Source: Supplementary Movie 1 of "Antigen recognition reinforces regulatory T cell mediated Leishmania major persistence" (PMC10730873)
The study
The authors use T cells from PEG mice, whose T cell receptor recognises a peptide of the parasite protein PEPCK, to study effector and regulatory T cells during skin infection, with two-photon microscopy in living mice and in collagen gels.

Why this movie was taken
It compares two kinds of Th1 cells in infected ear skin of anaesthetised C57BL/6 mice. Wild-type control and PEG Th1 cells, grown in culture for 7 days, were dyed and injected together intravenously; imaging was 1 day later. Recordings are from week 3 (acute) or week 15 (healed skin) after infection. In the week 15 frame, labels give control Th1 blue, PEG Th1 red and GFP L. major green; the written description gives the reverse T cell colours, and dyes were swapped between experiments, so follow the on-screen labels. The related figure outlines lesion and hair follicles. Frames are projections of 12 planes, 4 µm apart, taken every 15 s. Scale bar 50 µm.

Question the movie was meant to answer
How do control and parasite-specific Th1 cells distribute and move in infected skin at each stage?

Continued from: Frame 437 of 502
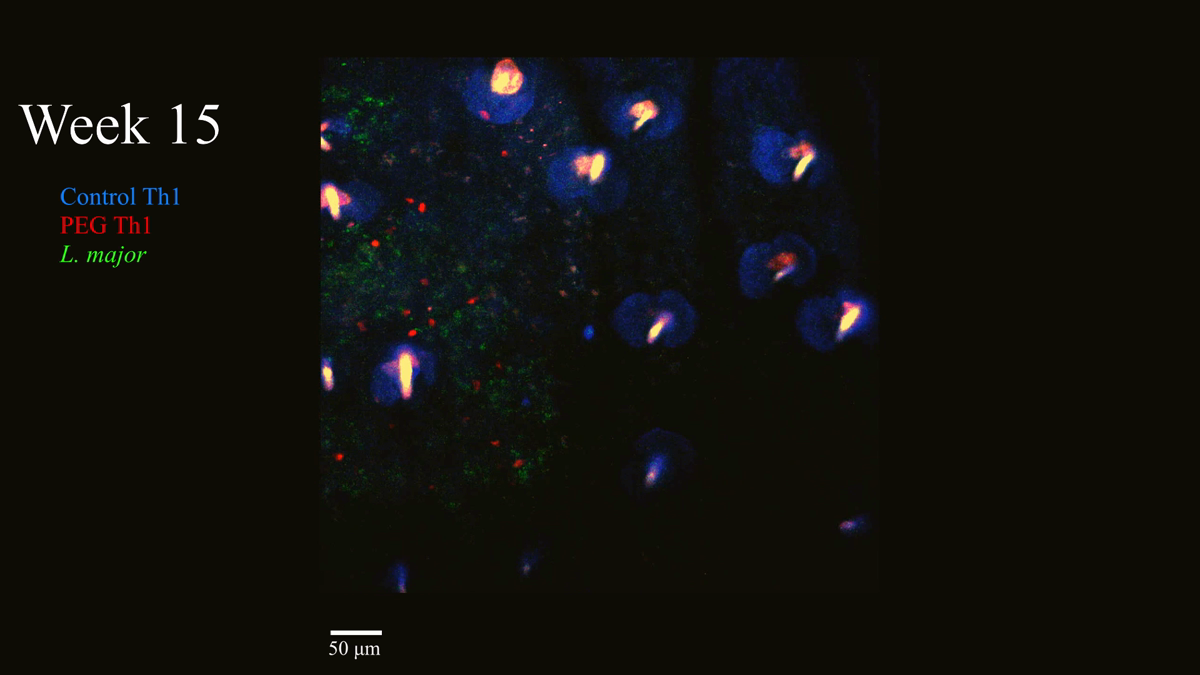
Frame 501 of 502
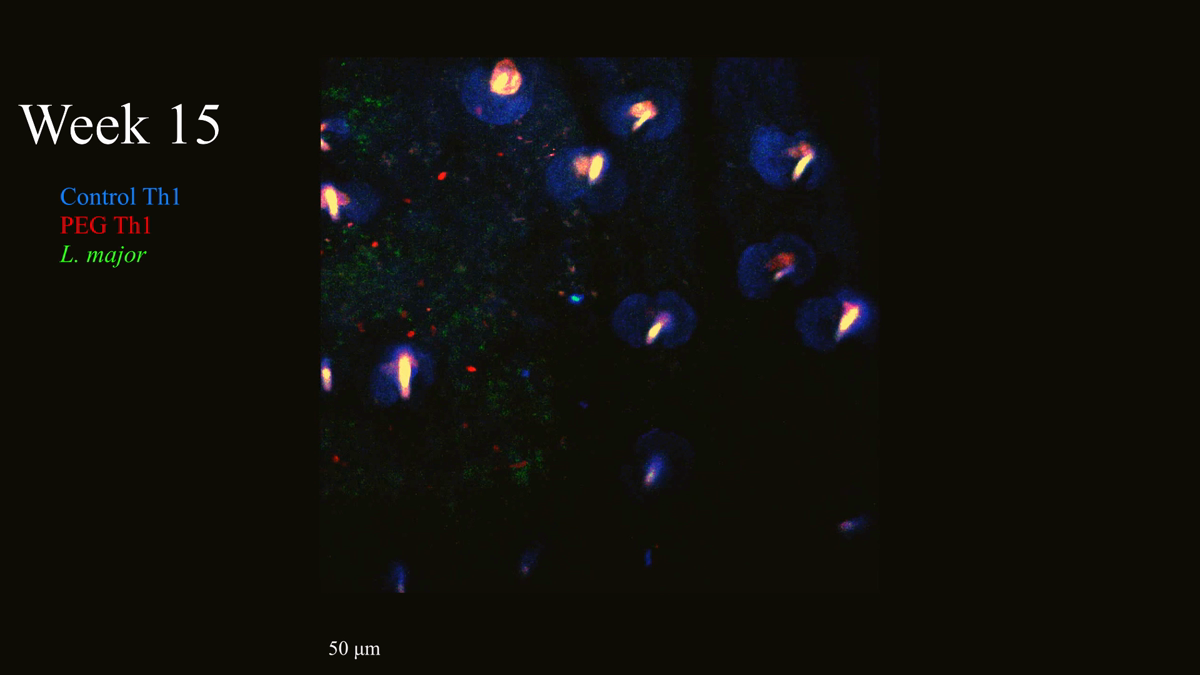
Healed skin supports crawling by Th1 cells of both kinds, while many PEG cells among L. major stay put. The control cell paused outside the lesion resumes late in the interval and moves roughly 35 µm, so its halt was temporary. The control cell within the lobe sets off again and shifts by nearly 30 µm, so parasite-rich tissue does not hold it for long. Two more control cells appear, one just outside the lobe and one far beyond the lesion that crawls about 40 µm farther away, so control cells are few here but still arriving in view.

One of the PEG pair that earlier mainly reshaped stretches and travels about 35 µm away from the dense parasites. By contrast, several PEG cells above the enclosed follicle hold their places, fitting antigen retention, though contacts with phagocytes are not resolved. Some PEG cells inside are less fixed: one at the lobe's edge brightens and moves almost 20 µm, one in the lobe stretches out in place, and the one that had recently come into view is gone, probably having left the imaged depth.

The control cell's green signal comes and goes, so it does not show infection. L. major and many PEG cells dim together, probably from focus or bleaching rather than parasite killing.

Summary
In infected skin, Th1 cells must leave vessels, crawl through dermis and find phagocytes presenting *L. major* peptides. Their distribution therefore depends on recruitment, access and retention.

At week 3 (frames 121–317), many control and fewer PEG Th1 cells occupied the dermis, mostly outside the lesion. Once the annotated hold ended (after frame 163), both kinds crawled. By frame 249 control cells had roughly doubled in the lesion's parasite-sparse part, from about five to ten, yet the densest parasites stayed nearly free of cells. Control cells came and moved without PEPCK recognition, so inflamed skin probably recruits Th1 cells broadly while dense infiltrate limits access. Around a weak parasite patch far from the main lesion, four or five PEG cells kept their places for about 20 minutes while control cells came and went.

At week 15 (frames 319–501), parasites were sparser and control cells few, two at first and four by the end. PEG cells lay mainly among parasites, and most held their places. Control cells crawled about 30–45 µm at a time, one of them inside the lesion lobe, and a PEG cell outside moved about 35 µm. This fits local antigen retention, although T cell receptor signalling and phagocyte contacts were not visible. Playback includes holds, so frame numbers do not convert directly to tissue time; each stage plays for a little over 20 minutes.

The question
The movie answers this partly. Distribution is the clearer part: at week 3 both populations lie mainly outside the lesion (frames 121, 185, 313), whereas at week 15 PEG cells predominate among parasites and control cells are rare (319, 373, 501). At week 3 both crawl outside, but PEG cells at the outlying patch shift about 3–4 µm in three minutes against about 13 µm for control cells there; too few cells lie among the dense parasites to compare. At week 15 most PEG cells inside stay put while a control cell crosses the lobe (373–501), which makes antigen-dependent retention likelier than crowding. In earlier intravital work, parasite-specific T cells also slowed in infected skin, and only some formed stable contacts with infected cells (PMC8172142). There is one field per stage, few control cells at week 15 and unknown input ratios, so the cause remains open.

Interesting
1. The acute lesion is not equally accessible throughout. Control cells increase in its parasite-sparse part between frames 185 and 249 and stay there to 313, moving as readily as outside, while the densest part stays nearly empty. Phagocyte packing or matrix might set this pattern, though a strip of poor signal borders the dense part. Confidence is moderate for the pattern, low for cause. Imaging collagen, myeloid cells and vessels with T cell tracks would test it.

2. PEG cells are retained at selected sites at both stages: around a small outlying patch at week 3 (185–317) and near the enclosed follicle in healed skin (373–501), while many parasite patches have none nearby. A few phagocytes may present most antigen, or a local niche may hold T cells. Confidence is moderate for persistence, low for cause. MHC class II blockade, a T cell activation reporter and labelled phagocytes could separate these.

3. Some control-dyed objects carry green signal: stationary ones at week 3, and a mobile one intermittently at week 15 (again at 501). They could be dye-bearing phagocytes, T cells overlapping parasites, or spectral bleed-through. Confidence in any explanation is low. Single-plane imaging with phagocyte markers and dye-swap controls would help.

